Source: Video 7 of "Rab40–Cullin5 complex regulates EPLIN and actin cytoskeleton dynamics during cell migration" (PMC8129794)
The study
The authors work with MDA-MB-231 human breast cancer cells. Rab40b is a small GTPase with a SOCS box, a motif that in other proteins recruits Cullin5 ubiquitin ligases. They ask what Rab40 proteins and their link to Cullin5 do in cell migration, using cells that express a SOCS-box mutant of Rab40b (Rab40b-4A) and cells without Rab40 proteins.

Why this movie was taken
It is one of three matching movies of lamellipodia (control, Rab40b-4A, knockout). This one shows Rab40-3KO cells, in which Rab40a, Rab40b and Rab40c were knocked out by CRISPR. Cells were plated on collagen-coated glass-bottom dishes, incubated overnight and imaged live at 37°C. The image is label-free transmitted light, described as DIC; there is no fluorescent marker, so grey levels reflect optical contrast only. Single panel, 50 frames, one every 3 s (about 2.5 min). No scale bar or clock is shown.

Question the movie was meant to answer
How do the lamellipodium and its plasma membrane behave over time in a cell lacking Rab40a, Rab40b and Rab40c?

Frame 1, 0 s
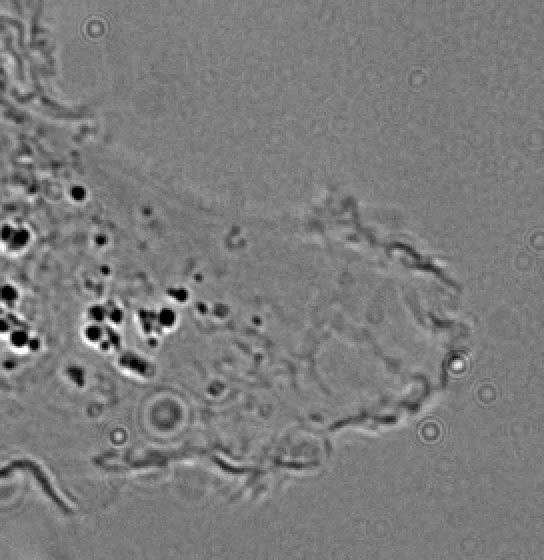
This is the front of a migrating breast cancer cell: a thin, organelle-poor lamellipodium spreading over collagen from a thicker, granule-filled cell body. In such cells, Arp2/3-branched actin polymerizes against the plasma membrane and pushes it outward, while retrograde flow and myosin pull the network back. Adhesions to collagen turn that push into advance. Where the sheet fails to hold, it lifts and folds back as a ruffle, which may collapse or close into a macropinosome.

Rab40 proteins, through their SOCS box, are thought to direct Cullin5 to ubiquitylate selected proteins, possibly including actin or adhesion regulators. With all three Rab40s removed, the movie asks whether the edge can still balance protrusion, ruffling and retraction.

The cell is already polarized, with a broad, rounded front. Its margin is uneven: dense, wavy ridges along both flanks and part of the tip are probably upturned membrane folds, since thicker or raised membrane gives more contrast than the flat sheet. Faint curved contours behind the tip could be folds on the dorsal surface or forming macropinosomes. The compact, refractile granules in the cell body are probably lipid droplets or late endosomes and lysosomes. One frame cannot show whether the edge is advancing, stalled or retracting.

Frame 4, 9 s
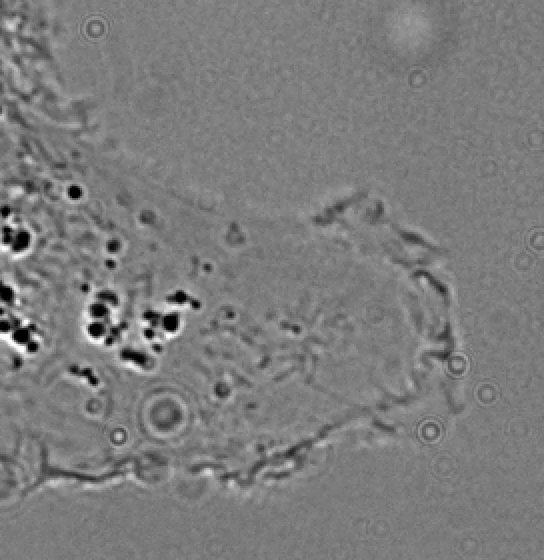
The lamellipodium is remaking its membrane folds within seconds while its front gains almost no ground, so protrusive actin assembly is probably going into ruffling more than into advance. On the rear part of one flank, a separate curved fold shifts toward the front by 3 s, then draws inward and meets the neighbouring ridge as a branched line by 9 s. On the opposite shoulder the single ridge breaks into several folds, and one flares outward. At the tip, folds bend and gather just behind the margin, which stays near its starting position. Weak adhesion or strong rearward flow could each explain this, and without a control we cannot tie it to Rab40 loss.

The faint contours behind the tip have largely dispersed without visibly closing, so they were more likely transient dorsal ripples than macropinosomes. Further back, one compact granule cluster opens into a chain, showing that its organelles move separately, probably through motors and cytoplasmic agitation.

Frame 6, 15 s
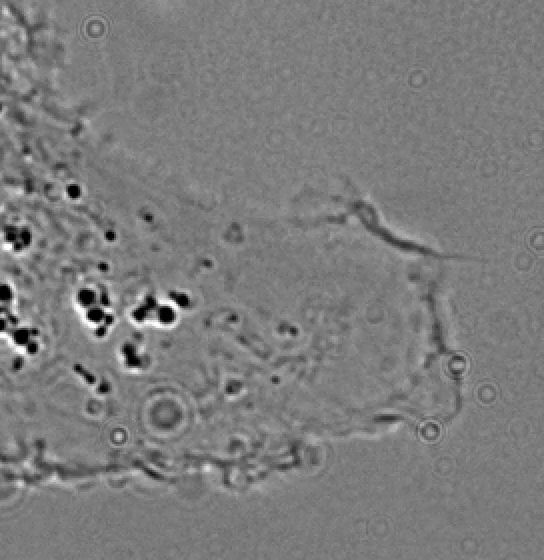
The lamellipodium is consolidating its folds on one shoulder while letting them flatten on the opposite flank, so ruffling is regulated locally rather than rising across the whole front. On the shoulder, the separate folds join by 12 s and condense into one dense ridge by 15 s, probably as raised membrane sheets meet and stack. A thin spike lengthens from its front end, well past the margin. It could be a filopodium driven by bundled actin or the free edge of a ruffle seen side-on; label-free contrast cannot decide. A faint veil also appears outside the rear of this ridge, perhaps a new thin protrusion.

On the opposite flank, the long ridge breaks into short folds that remain toward the cell body, leaving a smoother forward margin, as expected if raised membrane settles or its actin disassembles. The tip still gains almost no ground. One granule separates from the short chain, further evidence of independent organelle movement.

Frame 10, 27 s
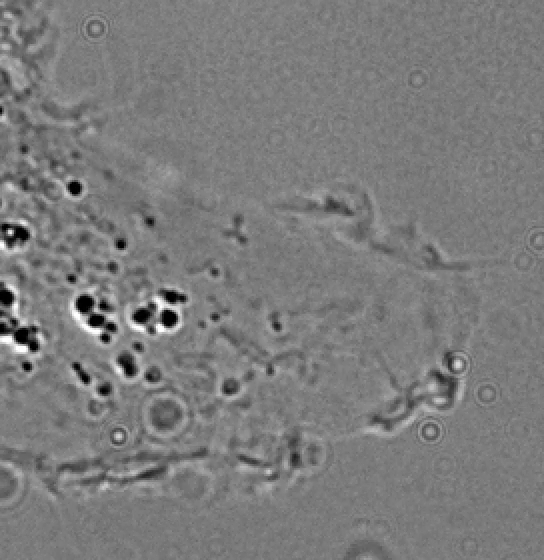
The lamellipodium is switching neighbouring stretches of its edge between spreading and folding, so it now gains a little ground in one place while drawing back in another. Along the tip, the ridge fades from 18 s, and by 24 s a second faint contour lies ahead of it. By 27 s a thin veil extends farther forward, probably new branched actin pushing out a flatter sheet. At the adjoining corner, folds join along the margin, then pull inward and crumple into a dense ridge, as expected if poorly anchored membrane is swept back by retrograde flow.

The shoulder ridge slides inward too, and as it does it breaks up and fans into faint veils. Its spike persists and reaches slightly farther, favouring a bundled-actin filopodium over a ruffle edge. The flank's earlier flattening was only temporary: its ridge reconnects by 18 s, then splits again. Whether this rapid switching reflects Rab40 loss needs the control.

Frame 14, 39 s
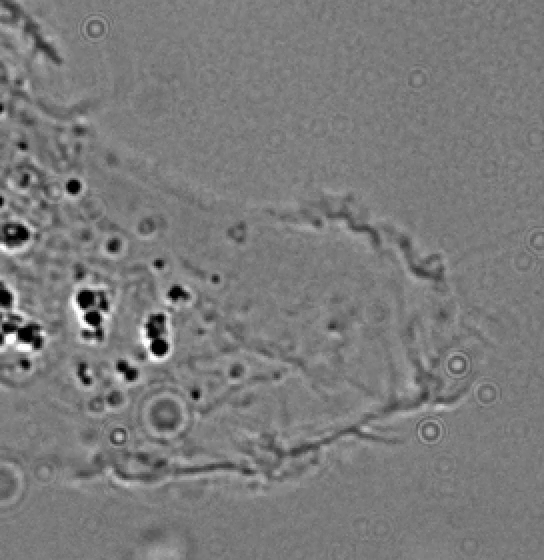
The lamellipodium is gathering scattered folds into long ridges along both sides while its tip stays a thin sheet, so ruffles are now coordinated over much longer stretches. On the shoulder, fragments join into one wavy ridge by 33 s, which thins and crumples by 39 s. On the opposite flank, disordered folds straighten by 36 s and link with the corner ridge by 39 s, although a side branch still splays outward. Folds rising along a shared actin-driven edge, or slack membrane swept rearward against it, could both produce this.

At the tip, faint veils reach slightly farther, but curved lines parallel to the margin appear behind them from 36 s, probably dorsal folds or actin arcs formed by retrograde flow. The spike pivots and fades as the ridge end sits farther back, so a retraction fibre is also possible.

Further back, the leading granule pair swings from side-by-side to stacked, mostly after 33 s, suggesting motor pulling or local cytoplasmic flow.

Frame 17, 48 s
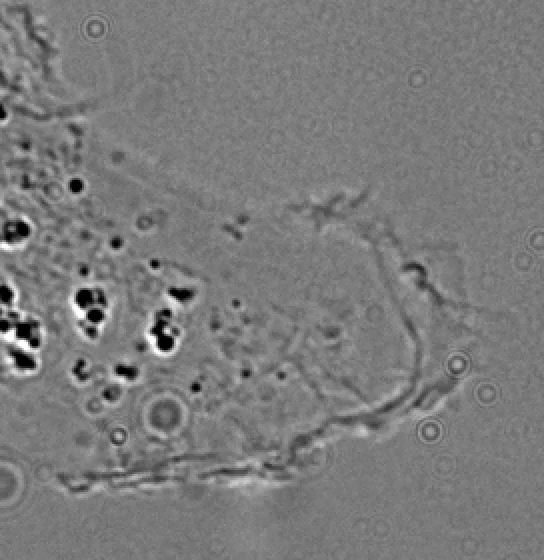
The lamellipodium is organizing its scattered tip folds into one continuous arc, set back from a thinner sheet that remains ahead of it. The flank ridge thickens toward the corner at 42-45 s, then by 48 s separates into an inner branch that curves behind the tip toward the shoulder and short outer folds left at the corner. The arc condenses almost in place instead of sweeping rearward, so retrograde flow alone explains it poorly. A dorsal fold or contractile actin arc at the lamellipodium-lamella boundary is likelier, though label-free contrast cannot separate them.

On the shoulder, the ridge end curls into a loop that drifts slightly inward and opens into a hook by 48 s, so no macropinosome visibly sealed. A thin spike reappears there from 45 s and a faint veil spreads beside it by 48 s, suggesting local protrusion continues.

The rear flank ridge frays into roughly parallel strands, so its long-range order lasted only seconds.

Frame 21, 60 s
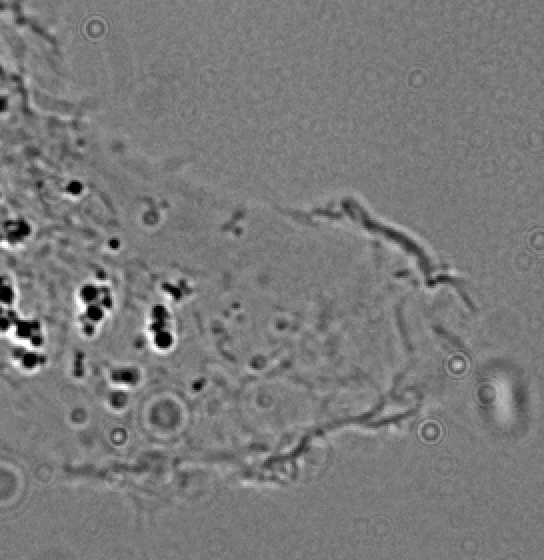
The lamellipodium pushes out a thin sheet on the shoulder and then folds it up, a full protrusion-to-ruffle cycle in about 12 s. The faint veil expands into a rounded lobe by 54 s, probably driven by branched actin. By 57 s a ridge with a forward-reaching tail has replaced it, and by 60 s the ridge is thick and dense. A poorly anchored sheet lifting and being pulled back would look like this, so the earlier veil produced little lasting advance.

The arc behind the tip fragments from 51 s, leaving a short remnant by 60 s. From about 54 s what is left also drifts slowly toward the cell body, so retrograde flow now appears to be carrying it. Such rapid loss favours a transient dorsal fold over a stable contractile actin arc, although rapid actin disassembly remains possible. At the nearby corner, the outer folds withdraw toward the cell body.

The rear flank's strands briefly merge at 51 s, then fade by 60 s as a faint, spiky veil emerges outside them, suggesting a switch from folding to spreading there.

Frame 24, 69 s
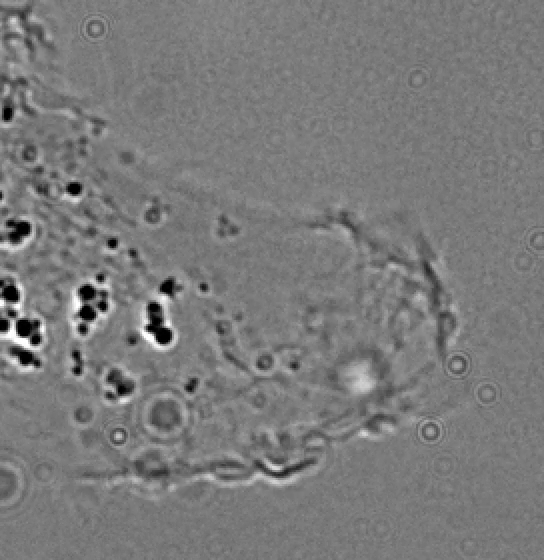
The lamellipodium is moving its strongest folding from the shoulder to the tip. The dense shoulder ridge buckles at 63 s and splits by 66 s. Its rear part thins to faint folds, while the front part lies along the tip margin by 69 s with fine creases behind it. The raised sheet may be folding sideways, or actin assembly may be switching on in neighbouring membrane. The margin still gains no clear ground.

The rear flank's switch to spreading was brief: its spiky veil gives way to a long ridge by 66 s. This extends into a dense bowed segment by 69 s, while the corner ridge ahead breaks into short folds.

Deeper in, a small granule moves steadily toward the cell body, probably by dynein or rearward flow, while a nearby loose granule group draws into a compact cluster. The blurred bright spot crossing the front drifts in from outside, so it is probably floating debris rather than a macropinosome.

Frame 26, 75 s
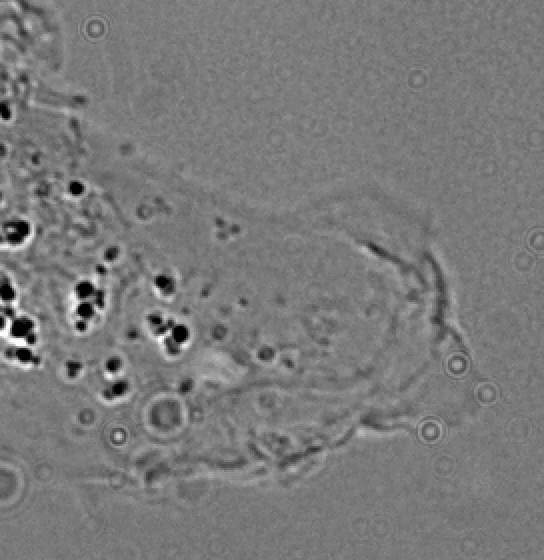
The lamellipodium is spreading again on the shoulder, pushing a smooth, thin sheet beyond the remains of its last ruffle. A faint outer contour shows at 72 s and by 75 s bounds a broad lobe, with the older fold condensed into a short ridge behind it. Probably renewed branched-actin assembly is driving fresh membrane outward while older folds are left behind, so ruffling has not disabled this stretch of edge. Another faint veil emerges where the tip meets the opposite corner. The dense ridge at the tip does not advance with it but slips inward, as expected if retrograde flow carries a raised fold back.

On the flank, the bowed ridge frays into short strands by 75 s, with faint membrane outside them, another brief swing from folding toward spreading. A long, curved contour also connects behind the tip, probably a new dorsal fold, though an actin arc remains possible.

Deeper in, the leading granule stack swings by 72 s, then loosens as a neighbouring cluster separates. The granules are therefore loosely tethered, and motors or local cytoplasmic flow could move them.

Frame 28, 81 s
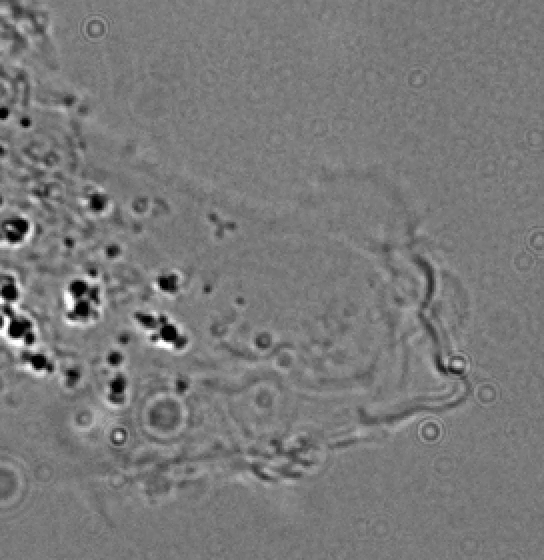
The lamellipodium is folding the freshly spread veil at the corner while pushing new membrane out beside it, so protrusion and ruffling are again running side by side. At 78 s a thin line bounds the corner veil. By 81 s the line has thickened into a dense ridge wrapping around the corner, probably as the poorly anchored margin lifts.

The tip ridge lengthens toward this corner at 78 s, then buckles, and its middle draws back by 81 s. A faint, rounded veil now lies ahead of it, so this ridge no longer marks the true margin; branched actin is probably extending a thin sheet beyond the fold. The shoulder lobe keeps pushing out along its rear part while its old ridge fades, but the part nearest the tip has already begun to draw back. Protrusion is therefore passing rearward along the edge, perhaps as a travelling wave of actin assembly.

On the rear flank, strands gather into a compact patch of short folds, perhaps crumpled slack membrane. Deeper in, one granule pair swings from oblique to end-on alignment along the cell's width, and a loose trio opens into a Y, again indicating flexible tethering.

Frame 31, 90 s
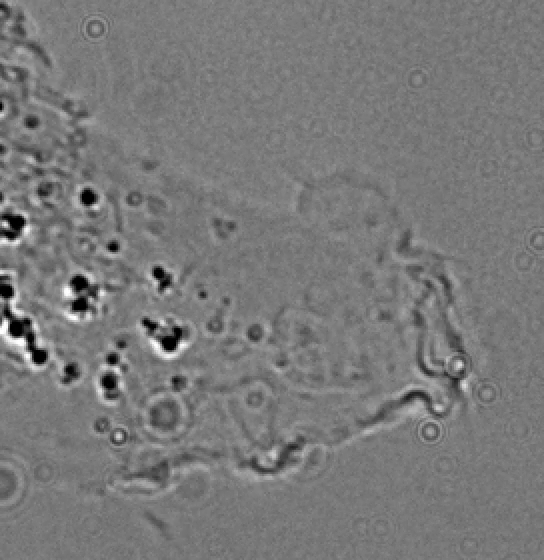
The lamellipodium is lifting the thin veil at its tip into a new ruffle while drawing the older ridge back, so successive rounds of protrusion and folding overlap at one edge. A faint second line appears along the veil's margin by 84 s, lengthens by 87 s and is a dense outer ridge by 90 s. The older ridge meanwhile thins and shifts inward. This supports the earlier reading that new membrane had spread ahead of it, and rearward movement fits retrograde flow carrying the fold back. The outer ridge forms near where the veil already ended, so little ground is gained.

At the corner, the wrapping ridge buckles inward into a hook, probably because poorly anchored membrane is retracting. The shoulder lobe keeps a smooth contour, but its rear part peaks at about 84 s and the whole lobe is drawing back by 90 s, so the sheet starts to retract before any dense fold appears on it. On the rear flank, the patch of short folds condenses into one curved ridge from 84 s.

Deeper in, an elongated granule cluster opens into a V, mostly between 84 and 87 s, suggesting motor pulling on flexibly linked organelles.

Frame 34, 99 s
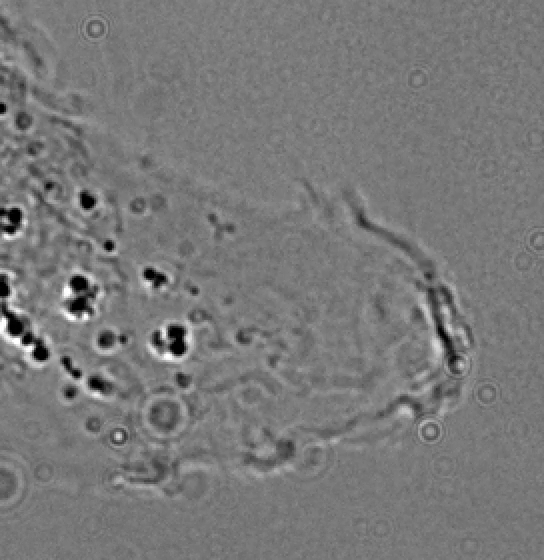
The lamellipodium folds up its longest-lived shoulder protrusion and links it to the tip ruffle, so folding appears to spread sideways along the edge. A broken line runs from the tip into the lobe by 93 s, joins into a continuous ridge by 96 s and is dense by 99 s. The ridge forms on the lobe's own margin as that margin keeps sliding inward, so the sheet is gathering into a fold while it retracts. Actin assembly or membrane lifting could be propagating laterally, or a poorly anchored sheet may be peeling up from the tip backward, the order in which the lobe had already begun to draw back.

At the tip, the two ridges draw together, while a thin outer contour remains ahead. The corner does the reverse: its hook narrows but persists through 99 s as its ridge weakens into diffuse folds. A faint veil lies outside it by then, so renewed spreading is likely, and no macropinosome visibly closed.

Deeper in, the V-shaped granule cluster compacts by 93 s and then holds its arrangement, so its opening was reversible, consistent with flexible linkage.

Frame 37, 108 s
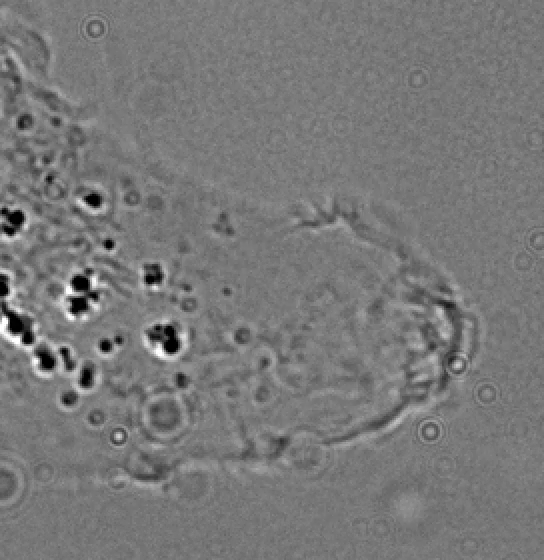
The lamellipodium is carrying its shoulder ruffle inward as it fades while folding the opposite corner again, so the sideways-linked ridge did not last. On the shoulder, the ridge thins from 102 s as it slips toward the cell body, and its rear end kinks inward at 105 s. By 108 s it is a frayed row of short folds with a faint, thin sheet outside. Actin disassembly in the raised membrane, rearward flow and renewed branched-actin protrusion beyond it are all likely.

At the tip, the paired ridges part and outline a loop by 105 s, which gives way to one thick ridge with creases behind it. The loop could have been a macropinocytic cup, but no vesicle is seen leaving it. A thin contour stays just ahead, with almost no net gain. The corner's spreading was brief: diffuse folds become parallel lines by 105 s, then a smooth, dense ridge.

Deeper in, one large granule has separated from its chain by 105 s while a neighbouring pair pivots, so the organelles still move individually, probably by motor pulling.

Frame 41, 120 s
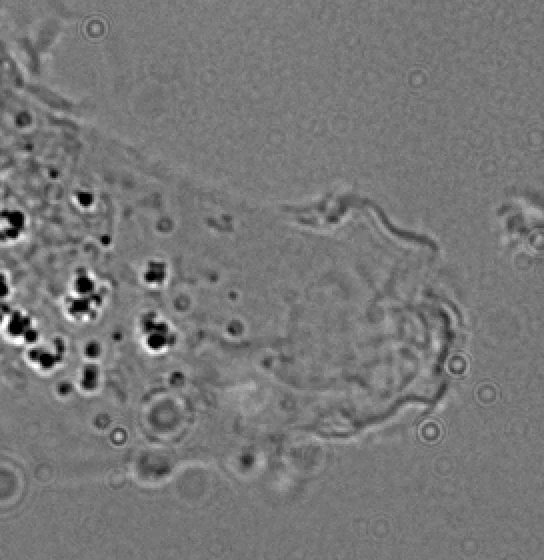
The lamellipodium rebuilds its shoulder sheet and then folds it abruptly, so spreading takes seconds while the switch to ruffling can be faster than the 3 s sampling. The thin sheet outside the old frayed folds extends until about 114-117 s. By 120 s the margin has drawn back and a continuous, dense, wavy ridge runs along it, with its front end free and separate from the tip ridge. Because ridge and retraction appear along the whole stretch at once, sideways spread from the tip explains this fold less well than at 99 s; the whole margin probably lifted together, perhaps after losing adhesion.

At the opposite corner, the ridge splits at 111 s and a rounded lobe briefly bulges out by 114 s, bounded by a dense line. It then indents and draws back slightly. Among the creases behind the tip, a small oval contour rings a brighter centre at 114 s but is lost by 117 s, so a transient cup or crossing folds are likelier than a stable macropinosome. The front again gains little ground.

Deeper in, the front granule cluster opens into a V at 114 s and recompacts by 120 s, repeating its reversible opening. A nearby granule leaves its smaller partner, supporting loose tethering.

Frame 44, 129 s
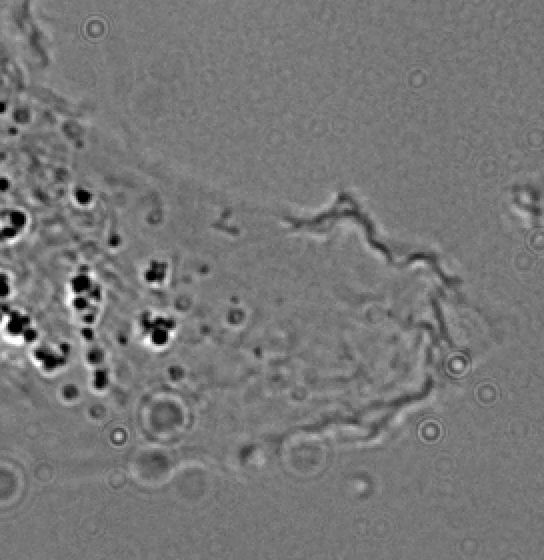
The lamellipodium is extending its shoulder fold toward the tip while sweeping it inward and drawing the tip ruffle back, so the tip again fails to turn protrusion into lasting advance. The shoulder ridge lengthens forward through 126 s as its whole middle slides toward the cell body. By 129 s it has kinked sharply inward, leaving an arched front segment that nearly reaches the tip folds, as expected if a raised, slack sheet buckles under uneven rearward pull. This fold reaches the tip from the shoulder, the reverse of the spread at 99 s, so folding has no fixed direction along the edge.

At the tip, the thick ridge curls by 123 s, then splits into an outer strand and a retracting inner fold. The corner's indentation smooths into a long ridge by 126 s, then forks, probably as stacked folds separate.

Deeper in, one granule cluster unravels, mostly between 126 and 129 s, into a file that nearly meets the pair beside it. The alignment suggests motors pulling linked organelles along a shared microtubule, though local flow could also stretch them.

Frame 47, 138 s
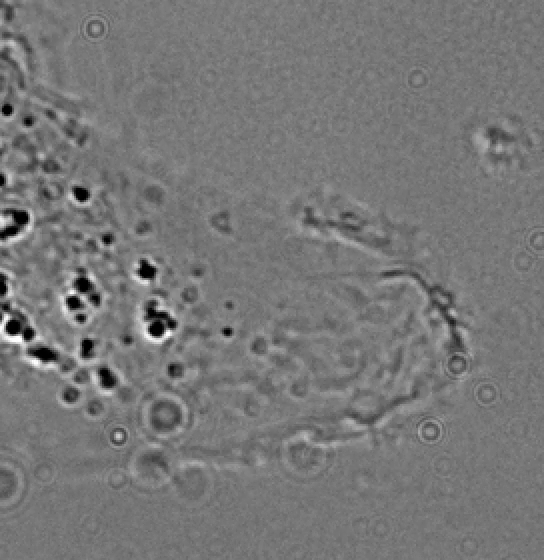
The lamellipodium shifts its folding from the shoulder back to the tip while the shoulder flattens into a thin sheet. By 132 s the shoulder ridge joins the tip folds, which splay into several forward-pointing strands, probably creases in a slack, raised sheet; short actin-bundled spikes are also possible. By 138 s these strands have gathered into one dense, beaded arc along the tip, again with little lasting advance.

The shoulder ridge breaks up by 135 s, leaving patchy folds within a faint veil, as expected if raised membrane settles and spreading resumes. The corner ridge shortens and thins, while faint curved contours become clearer behind the tip, probably dorsal ripples; no macropinosome visibly closes.

Deeper in, the granule file separates from its parent cluster by 132 s and its members regroup, so any shared pull along a microtubule was brief. A ring-like granule ahead of the clusters becomes compact and dark by 138 s, more likely by changing height through focus than by shrinking.

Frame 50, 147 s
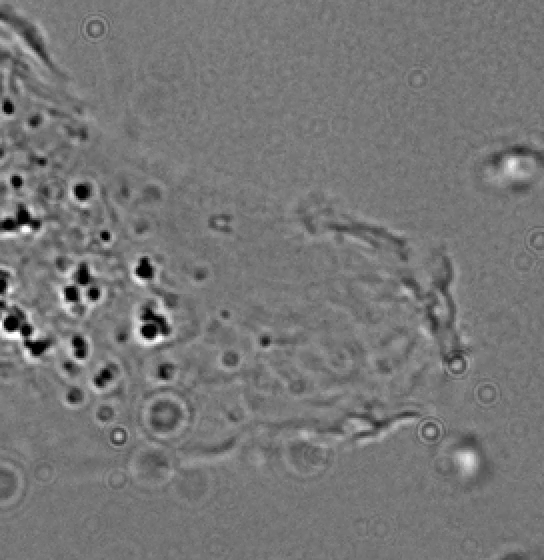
The lamellipodium ends the movie still cycling its edge without clear advance. At the tip, a second line emerges outside the beaded arc by 141 s and the front end forks by 144 s. By 147 s two strands enclose a narrow loop, probably a raised sheet opening apart or a macropinocytic cup, but no closure is seen. The shoulder's patchy folds draw into a ridge, and the corner ridge lengthens and thickens. A broad, dense fold also rises along the cell body's margin behind the shoulder, so ruffling is not confined to the tip.

Deeper in, a ring-like granule moves steadily toward the cell body while a compact dark granule appears on its tip side at 144 s and then barely moves. It could be the one that had become compact, after a fast jump, but that one may instead have blurred in place while a dark spot beside the ring moved forward. Either way two neighbours separate in opposite directions, which favours motors, probably kinesin and dynein on microtubules, over bulk flow.

This Rab40-deficient cell therefore still protrudes, but its new membrane repeatedly folds. Only the control can show whether that reflects Rab40 loss.

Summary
A lamellipodium advances when branched actin pushes its membrane outward and adhesions hold the new sheet down. Membrane that is not held can lift into ruffles and be carried rearward. This Rab40-deficient cell kept protruding for 147 s, but its tip gained almost no lasting ground.

Neighbouring stretches of edge cycled separately, yet nearly every fold that could be followed slid from the margin toward the cell body, typically for 10-25 s, before fading. Folds linked into long ridges along both sides by 39 s. An arc condensed behind the tip by 48 s, then drifted inward and broke up by 60 s. The shoulder spread thin sheets that folded by 60, 99 and 120 s; the sheet of 72-90 s was already retracting before its fold darkened. The tip raised a new ruffle outside an older, retreating one at 81-90 s, then carried one thick ridge at 108 s, a beaded arc at 138 s and a split, looped fold at 147 s. No lasting macropinosome was seen; an oval contour behind the tip at 114 s was gone by 117 s.

Behind the sheet, granule clusters opened and recompacted while single granules moved independently, probably pulled by motors on microtubules.

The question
The movie partly answers it. The lamellipodium and its membrane are highly dynamic: thin sheets spread, lift into ridges and are swept inward within seconds to tens of seconds, at different places and times. The frames at 0, 39, 75, 108 and 147 s show folds in changing positions while the tip stays near its starting line. The 48-60, 72-99 and 108-129 s intervals show spreading, folding and inward movement most clearly.

The matching control cell also sends its folds inward, so that behaviour alone is not a sign of Rab40 loss. Its folds, however, are short, fine and crowded into a broad rim all round the front, whereas this cell raises fewer, longer and denser ridges with bare sheet between them. With one cell per movie and no scale bar, this is a hint, not a measured difference. In the same cell line, losing Rap2, a Rab40-Cullin5 target, lengthened edge retraction and reduced the ruffling measure (PMC12752515), so a related defect is plausible. The movie cannot show actin, adhesions, Cullin5 or ubiquitylation, so weak adhesion remains a guess.

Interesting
1. Folds move inward consistently, but folding has no fixed direction along the edge. The shoulder lobe peaked from tip side to rear at 75-84 s, and its fold followed in the same order at 90-99 s. Folding ran from shoulder toward tip at 120-129 s, after appearing along the whole shoulder between 117 and 120 s. Retrograde flow could explain the inward sweep; local actin waves or sudden adhesion loss could explain the lateral pattern. In other cells, fast flow in the lamellipodium slows behind new adhesions (PMC2535565). I am fairly sure of the pattern, not the cause. Faster imaging of labelled actin and paxillin, with TIRF to follow membrane contact, would test it.

2. Folding on the rear flank dwindled: long ridges at 0 and 39 s, sparse folds at 108 s, almost none after about 123 s and one short ridge by 147 s, while tip and shoulder stayed active. Fold contrast there fell to about a third, so I am fairly confident of the loss; that ruffling is concentrating forward is less certain. Longer movies with a Rac activity sensor would test it.

3. Granule clusters opened and recompacted (84-99 s, 114-120 s), and two neighbours separated in opposite directions at 141-147 s, although which granule moved forward is ambiguous. Flexible tethers and opposing motors are plausible, but organelle identity is unknown. Lipid-droplet and lysosome dyes, then nocodazole, would test this.

